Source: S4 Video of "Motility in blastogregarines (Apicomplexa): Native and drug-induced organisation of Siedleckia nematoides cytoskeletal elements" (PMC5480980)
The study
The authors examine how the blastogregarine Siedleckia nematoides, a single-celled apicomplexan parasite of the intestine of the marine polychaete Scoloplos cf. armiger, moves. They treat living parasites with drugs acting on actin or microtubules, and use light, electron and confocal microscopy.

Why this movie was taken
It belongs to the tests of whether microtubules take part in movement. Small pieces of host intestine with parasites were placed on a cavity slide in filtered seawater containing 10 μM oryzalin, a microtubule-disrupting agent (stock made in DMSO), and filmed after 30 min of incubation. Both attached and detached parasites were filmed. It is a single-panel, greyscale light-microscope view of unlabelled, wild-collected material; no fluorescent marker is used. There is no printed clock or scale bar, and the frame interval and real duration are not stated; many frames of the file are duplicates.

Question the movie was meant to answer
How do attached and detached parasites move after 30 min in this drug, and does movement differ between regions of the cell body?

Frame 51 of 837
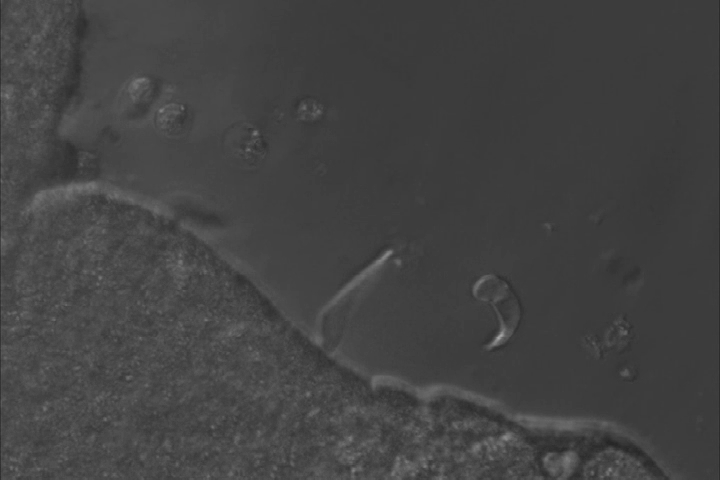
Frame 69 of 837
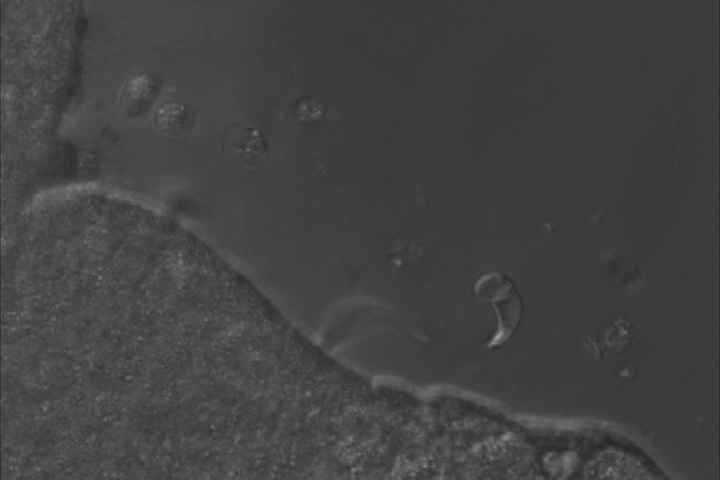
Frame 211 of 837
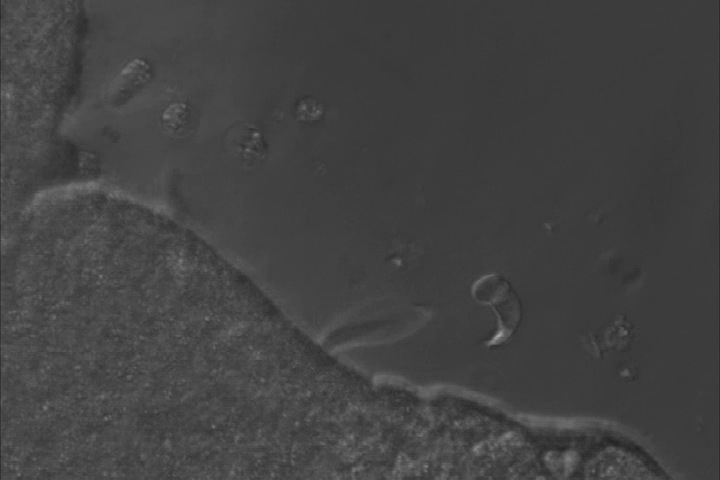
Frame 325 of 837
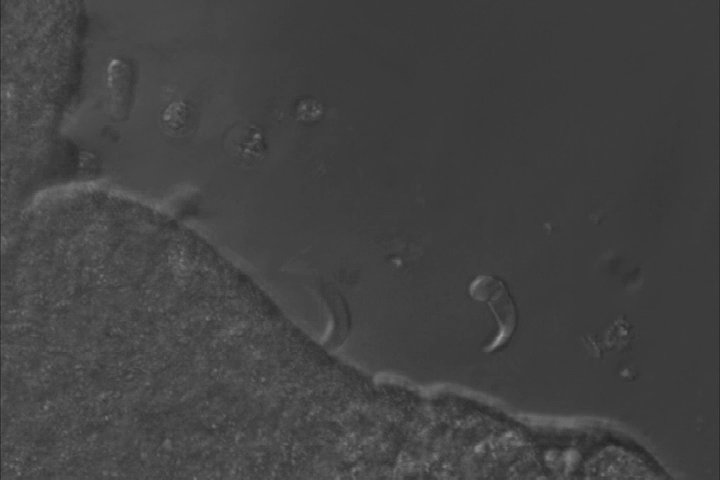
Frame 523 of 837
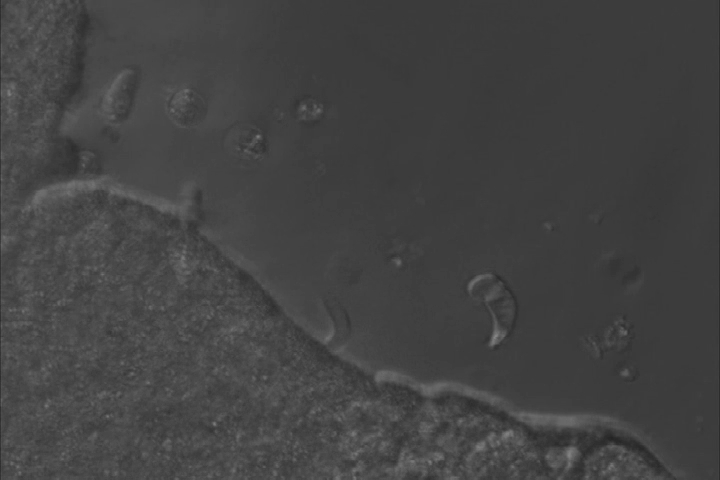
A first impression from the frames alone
Twist at the top of the rise may decide which side the cell falls to. In many ordinary strokes the extended distal body becomes one sharp line before it bows back to the usual side (48, 191, 263, 382, 453, 739). In rises that go on to overswing, the extended body is fainter and shows two separated edges (310, 644, 787). Frame 715 also looks broad but is followed by the sharp form at 739 and an ordinary fall, so the sharp state may be a later step that overswing strokes skip. A flat ribbon bends easily only across its thin direction, so torsion could select the bending plane and the direction of fall. Inference: failed or late twist lets the cell continue past upright. Defocus could imitate part of this.

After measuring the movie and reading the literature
Faint strokes are probably moving, not untwisted
One tethered parasite paused near upright and dropped back in 8 of 12 strokes and swung over to the other side in 4; those 4 looked fainter only once the body was already past the pausing position, probably in large part because it was still moving, so the movie does not show that a twist chooses the side.

Twist was not measured here and cannot be: the movie has one focal plane and no stated exposure. What can be tested is whether the proposed optical sign comes before the choice of side. It does not, at this sampling, in the one cell available.

This attached Siedleckia, after 30 min in oryzalin, makes twelve rises in about 148 distinct images. It returns to the usual side in 8 and overswings in 4. In the first extended image, brightness, width, edge ratio and angle do not separate the 4 from the 8; six ordinary rises are also dim there. In the second image the overswings are fainter in 4 of 4 (peaks 13.6-26.3 against 35.0-53.7), but all 4 are already past every ordinary stroke in angle. Width and edge ratio, closer measures of a ribbon turning edge-on, do not separate. Thus the faintness is seen; the one-line versus two-edge distinction is not confirmed.

Motion is the likeliest main reason. Brightness falls with speed, and a trend fitted to ordinary strokes alone puts all 7 overswing images within two residual SD. Frames 651 and 793 contain ghost copies.

Several measurements go against motion as the whole answer. The simulated blur needed is about a full inter-image step or more, 18.7 deg for frame 651. Three of 4 second images are about one SD dimmer than predicted. Frames 549 and 685 are dim though their ridge moves little, and 105, 577, 595 and 197 also break the speed rule. Roll, orientation or focus must contribute.

Some frames weaken the torsion rule. Broad, double-edged 549 and 685 fall to the usual side, though they arrive from the other direction. At the far side all 4 overswings show a narrow distal ridge on a broad proximal curve, so twist is probably present later; those ridges are dimmer than ordinary upright ones. Frame 311 looks nearly single-lined before an overswing, but its edge ratio is not low, so it is ambiguous.

None of the five other movies opened has comparable outcomes. The source paper reports twisting, side-to-side turning and posterior rigidity; its oryzalin figures are fixed cells. Nothing I viewed there plots fall direction. Twist before bending is known in haptonemata.

Conclusion: two outcomes are visible in one cell; the sign of missing twist is confounded with motion and view. Torsion as selector is unsupported, not excluded. Short-exposure volumetric imaging of several cells would decide.

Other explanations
1. Roll, azimuth or focus differs, as consequence or accompaniment of the swing: about 30% as main cause, likely a contributor. For: residuals above; 549 and 685 show both edges widely apart although not fast; relief contrast is directional (established knowledge). Against: cannot be isolated in one focal plane.
2. Missing or late torsion selects the side (first reader): about 10%. For: peak separates 4 vs 8 in the second image; the cells are flattened and twist. Against: 0 of 4 measures separate in the first image; width and edge ratio never separate; the peak separates only when angle has too; broad two-edged 549 and 685 are followed by a usual-side fall (different arrival direction, so only indirect). At the far side all 4 overswings show a narrow distal ridge (peaks 22-32 at 327, 533, 669, 805; width 5-7 px; edge ratio 0.19-0.30) on a broad proximal curve, suggesting twist is not absent later; these peaks stay below the 35-54 of ordinary upright images.
3. Tip caught on a stationary particle at (398,262): about 5%. For: tips at 55, 265, 463 lie at it. Against: it does not visibly move; strokes 105 and 577 reach past it and still fall ordinarily.

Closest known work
Nearest: PMC5480980 (opened in passages): same species, drug and movie; reports twisting, posterior rigidity and side-to-side turning. Left as new: only the count of two outcomes in this one cell (8 return, 4 overswing), a descriptive detail. PMC5669490 (opened in passages): Selenidium archigregarines, some extremely flattened, bend, twist and coil; no torsion-direction test. PMC6398456 (opened in passages): haptonema coiling starts with twisting then writhing; twist before bend, but no choice of side. PMC8048621 (opened in passages): flagellar anisotropic stiffness and torsion; different structure. PMC6868162 (search opening only): twist-to-bend ratios in biological rods.

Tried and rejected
Prediction from the first extended image: none of four measures separates (n=4 vs 8, low power). Edge ratio as twist measure: no class difference. Speed as the complete explanation: rejected by 549, 685 and by 105, 577, 595, 197. Partial-exposure blur as complete explanation: needs about a full step or more. Equal brightness when overswung cells pause: not so, far-side peaks 22-32 vs 35-54. Tip capture: particle within about 1 px when uncovered, two ordinary strokes pass it. Irregular timing: intervals similar. Other movies: no comparable outcomes. First polar tracker was contaminated by the drifting tissue edge; a check used a local background and restricted angles.

